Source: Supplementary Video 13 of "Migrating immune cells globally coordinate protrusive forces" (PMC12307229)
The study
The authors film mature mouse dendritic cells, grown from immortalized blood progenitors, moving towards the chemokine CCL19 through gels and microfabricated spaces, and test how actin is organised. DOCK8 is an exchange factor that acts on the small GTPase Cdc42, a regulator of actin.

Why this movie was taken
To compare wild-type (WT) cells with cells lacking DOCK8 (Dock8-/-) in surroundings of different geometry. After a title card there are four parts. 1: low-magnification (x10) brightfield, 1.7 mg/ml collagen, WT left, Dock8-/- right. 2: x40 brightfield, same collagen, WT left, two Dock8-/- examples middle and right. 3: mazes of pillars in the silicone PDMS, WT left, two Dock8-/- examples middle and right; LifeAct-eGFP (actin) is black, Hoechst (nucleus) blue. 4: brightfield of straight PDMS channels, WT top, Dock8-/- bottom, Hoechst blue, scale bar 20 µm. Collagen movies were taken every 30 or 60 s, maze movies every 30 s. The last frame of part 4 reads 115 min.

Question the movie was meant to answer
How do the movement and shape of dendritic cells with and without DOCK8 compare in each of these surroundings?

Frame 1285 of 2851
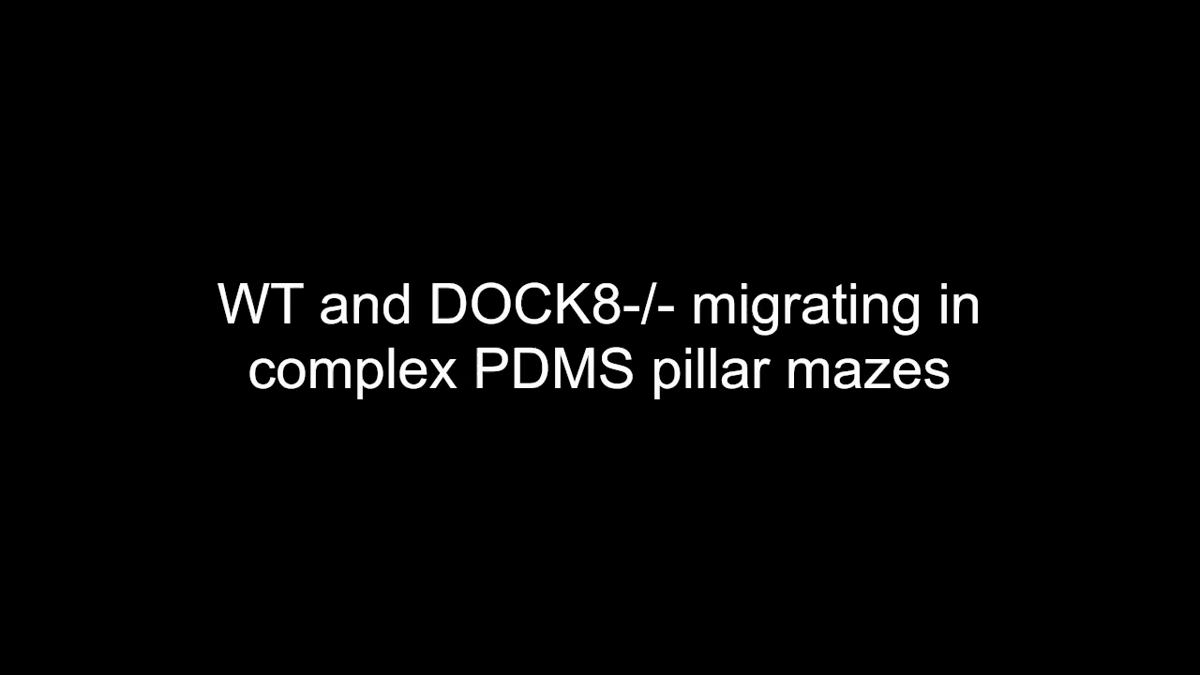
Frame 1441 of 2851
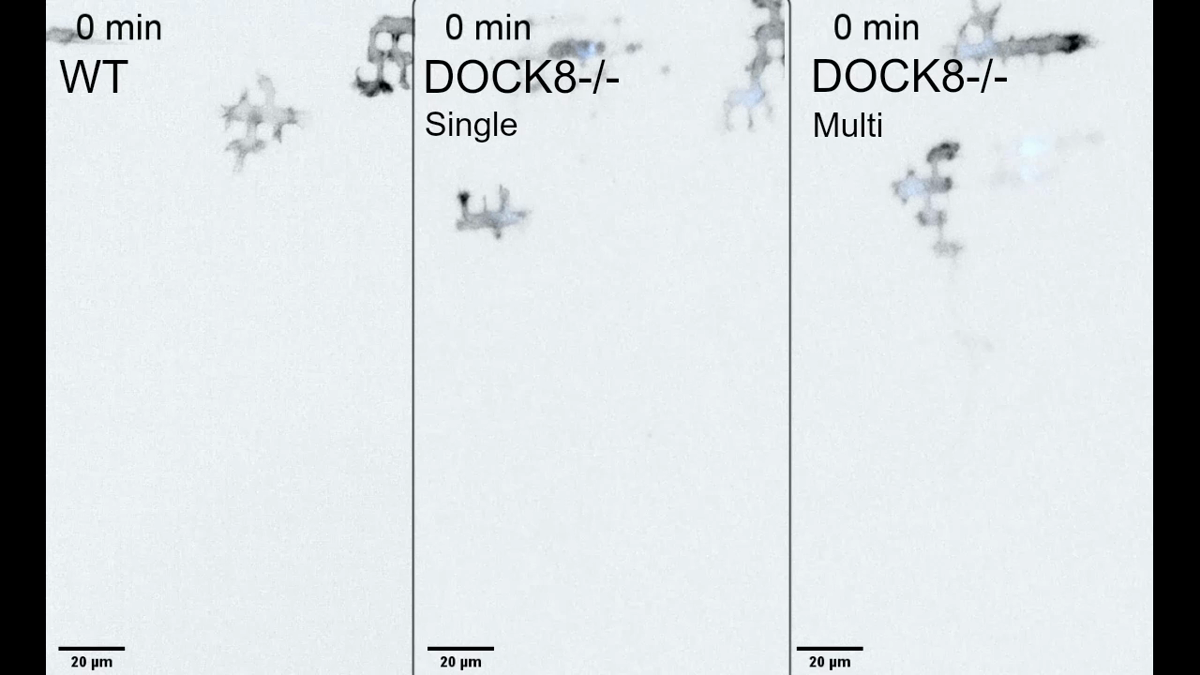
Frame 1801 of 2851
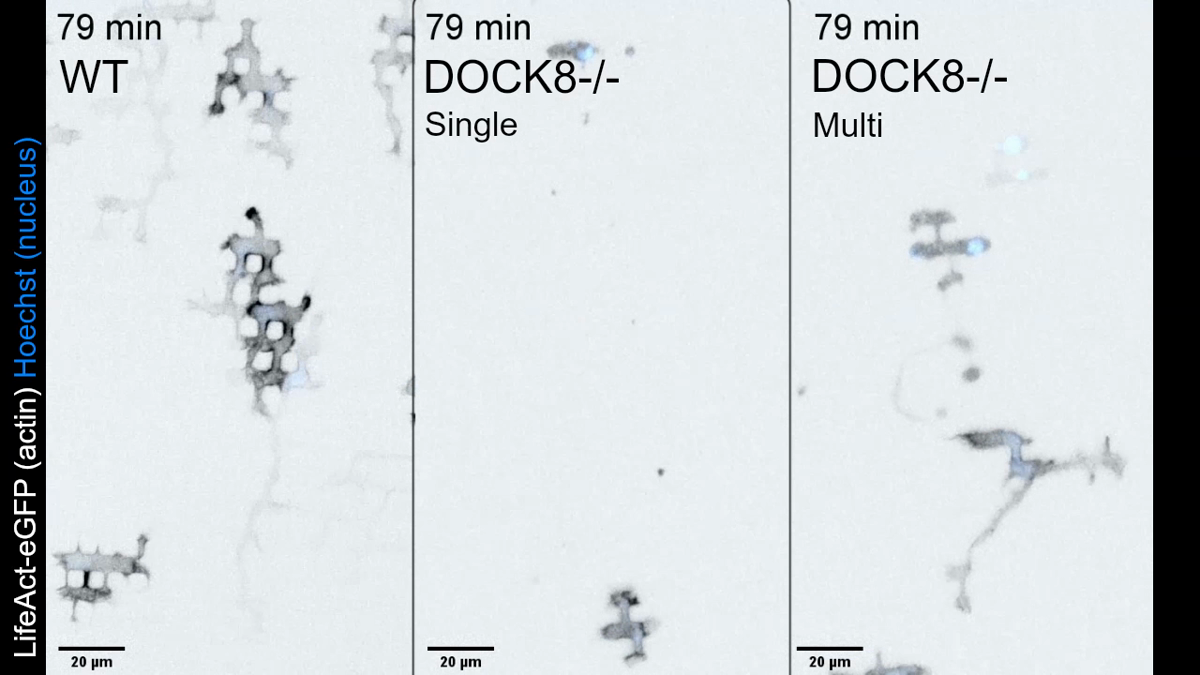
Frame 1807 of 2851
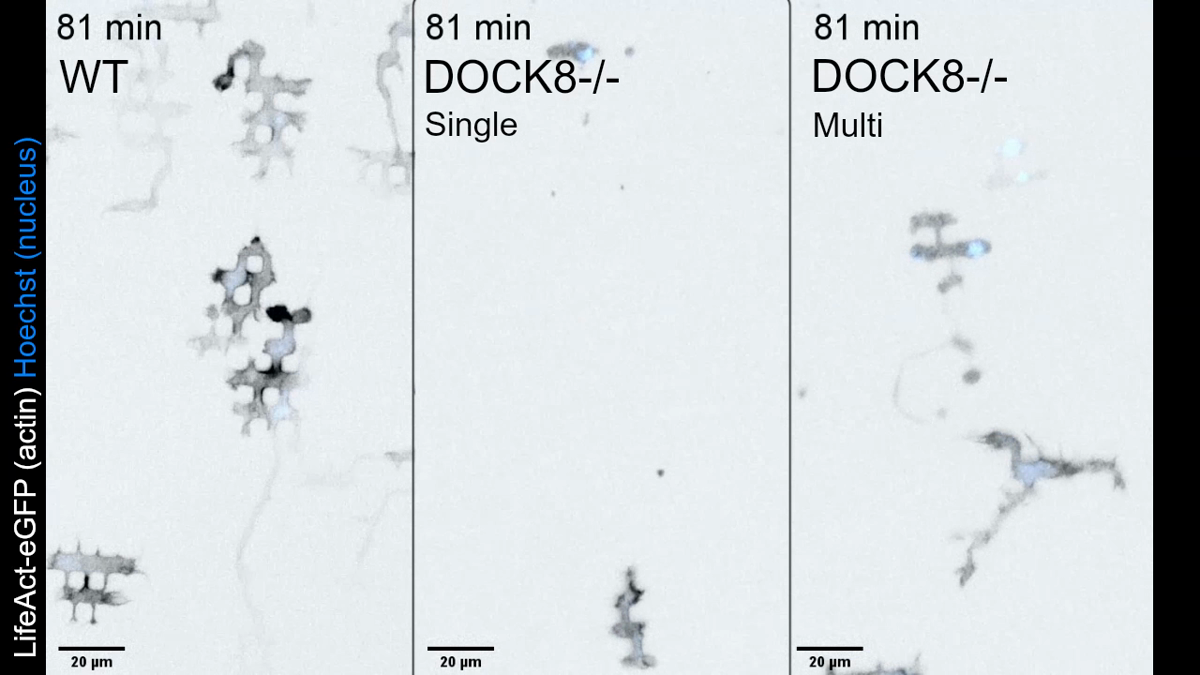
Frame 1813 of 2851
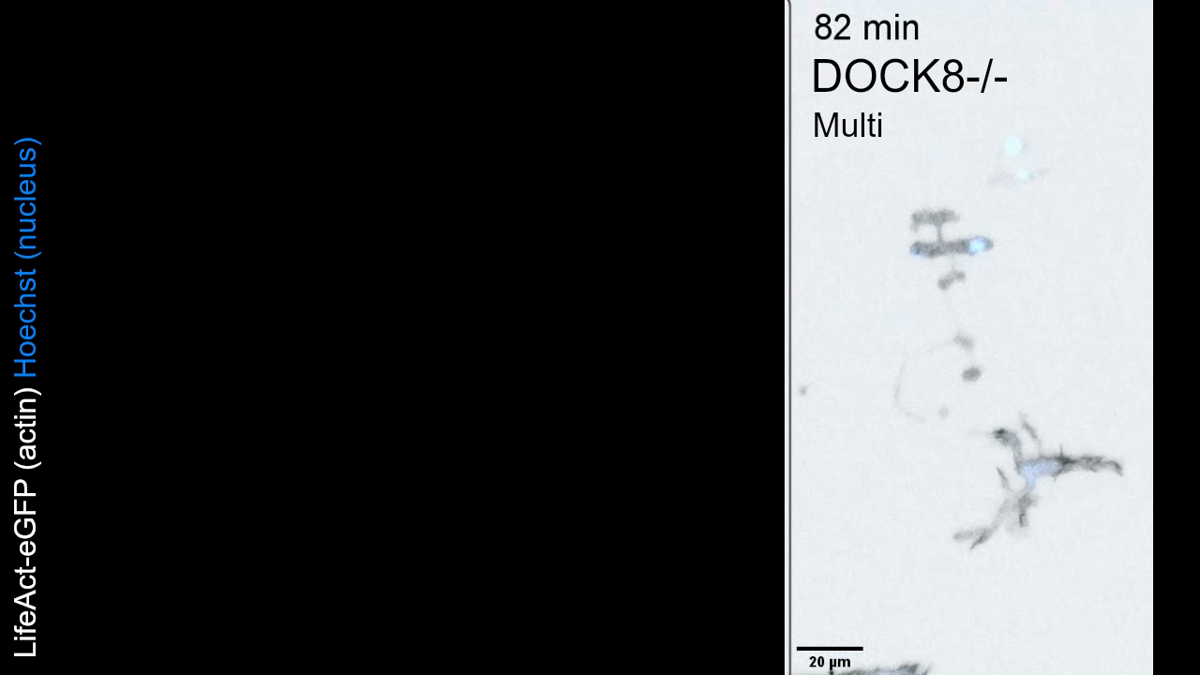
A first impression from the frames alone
Two actin pools may separate: mutants keep dense actin at tips and rear but show little in the middle of the body. Seen: wild-type cells repeatedly carry a dense LifeAct band in a neck near the nucleus (6, 42, 60, 77-81 min) as well as dense rear knobs. The single mutant has a dense LifeAct spot at an arm tip at 0-6 min and at its rear end near 79 min, so it can build dense actin. The branched mutant has its strongest LifeAct at edges and tips and little around the nucleus. Inference: losing DOCK8 may remove a confinement-linked central pool specifically, leaving rear and front actin intact. The central pool could resist compression, hold arms together or help the nucleus pass. Limits: few cells, possible overlap among wild-type cells, and the single mutant at 77-79 min may also have some dense patches in the body.

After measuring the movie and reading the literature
Mutant cells lack the wild-type central actin band
As a normal immune cell squeezes through a forest of pillars it often holds a dense band of actin in the gap its body is passing through, whereas the cells lacking DOCK8 filmed here almost never do, although they still build dense actin at arm tips and rear; this is the source paper's own main finding, seen again in the maze.

A dendritic cell crossing a pillar maze must thread its body through gaps of 1-3 um. In the wild-type panel one cell does this alone for half an hour, and an intense LifeAct band sits in the gap its body occupies and reappears in the next.

I fitted the pillar rows and compared LifeAct in gaps flanked by cell on both sides with the median between rows in the same cell. The ratio passed 2.5 in 25 of 30 frames of that one wild-type cell, and in 1 of 59, 0 of 27 and 2 of 67 frames of three Dock8-/- tracks. Other wild-type cells with a single visible nucleus passed it in 21 of 38 readings, against 0 of 51 and 2 of 59 in the same scan of the mutant panels. In those 21 readings the band was ahead of the nucleus in 12, level in 5 and behind in 4. So the band is common in wild type but intermittent, and the first cell is a strong example.

Gap width could have confounded this. At matched widths the difference stays: 20 of 26 wild-type readings against 1 of 148 mutant readings in necks 7-10 px wide at half maximum. The few narrowest wild-type necks were not bright.

The mutants can make dense actin: their brightest spots lie mostly at arm tips and rear knobs. Relative to the cell median this peripheral actin was not higher than in wild type. Under agarose, in another movie, core LifeAct was 3.7-4.5 times the cell median in wild type and 1.6-1.7 in the mutant.

What is seen is a genotype difference in actin position in few cells, without a volume marker. Cause and function are not tested by this movie. The authors test them elsewhere: Dock8-/- cells under stiff agarose lack the pool, DOCK8-GFP restores it, bead displacement falls and leading-edge actin rises (Figs 3 and 4). Narrower constrictions give more wild-type actin (Fig. 1), and Cdc42 or WASp loss weakens the pool. The reader's inference is therefore the paper's headline. Fig. 5f,g uses this maze for shape and speed only, so the maze LifeAct comparison is merely another setting. Perinuclear Arp2/3 actin in dendritic cells (PMC4796365) and central actin in neutrophils (PMC12889812) are the nearest other papers opened.

One leftover, a weak band in one mutant while its nucleus lay in the gap (1461-1471), did not generalise: 157 mutant readings with Hoechst in the gap had medians of 1.20-1.26. The finding is real and well interpreted, but already published in its source.

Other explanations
1. Thicker region or more cytosol in the neck, about 3%. Against: mutant necks are near the cell median (strict medians 1.14-1.26); plain GFP at a constriction has a ratio of about 0.77 by eye from Fig. 3j, though in Dock8-/- cells only. No volume marker in this movie.
2. Overlapping WT neighbours, about 1% for the tracked cell, which is alone at 3-36 min. It could inflate some of the 38 nucleated readings although components with two nuclei were excluded.
3. Different gap widths between panels, about 3%. Tested: the difference persists in 7-10 px and 10-13 px necks. Widths are of the cell in the gap, not of the pillars.
4. Display contrast or Hoechst overlay, about 2%. Against: within-cell ratio, same background in all panels, blue channel. Gamma cannot be excluded.
5. Cell-to-cell variation, about 5% for the sign and more for the size: the tracked WT cell (5.29) is well above other nucleated WT cells (2.85), so the gap is smaller than the first cell suggests.

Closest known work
PMC12307229 (opened, source): same cells, same conclusion, under agarose and in constrictions. Left over: the LifeAct comparison by genotype in this maze, which is only a further setting for the same result.
PMC4796365 (opened, passages): WT dendritic cells accumulate Arp2/3-dependent LifeAct around the nucleus in constrictions, downstream of WAVE2; no DOCK8 in the passages read.
PMC12889812 (opened, passages; preprint): Cdc42- and WASP-dependent confinement-induced central actin in zebrafish neutrophils; cites DOCK8 work.
PMC13314484 (review, one passage opened): lists Shen et al. 2025, Sci Immunol, 'A Dock8-dependent mechanosensitive central actin pool maintains T cell shape and protects the nucleus during migration'. By title the same idea in T cells; not found in the open collection, not read.
PMC4267229 (Zhang 2014, DOCK8 and lymphocyte shape): tried, not available.

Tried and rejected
First lattice tracking switched WT cells; replaced by overlap tracking. Threshold 28 loses the dim WT cell. First agarose segmentation found no WT cell; redone until it detected the visible WT pool. Gap-width confound tested and not supported. Nuclear-passage dependence of the mutant residual tested and not supported. Raised tip actin in mutants looked for and not found relative to cell median. A constant WT band: rejected, present in 21 of 38 nucleated readings.

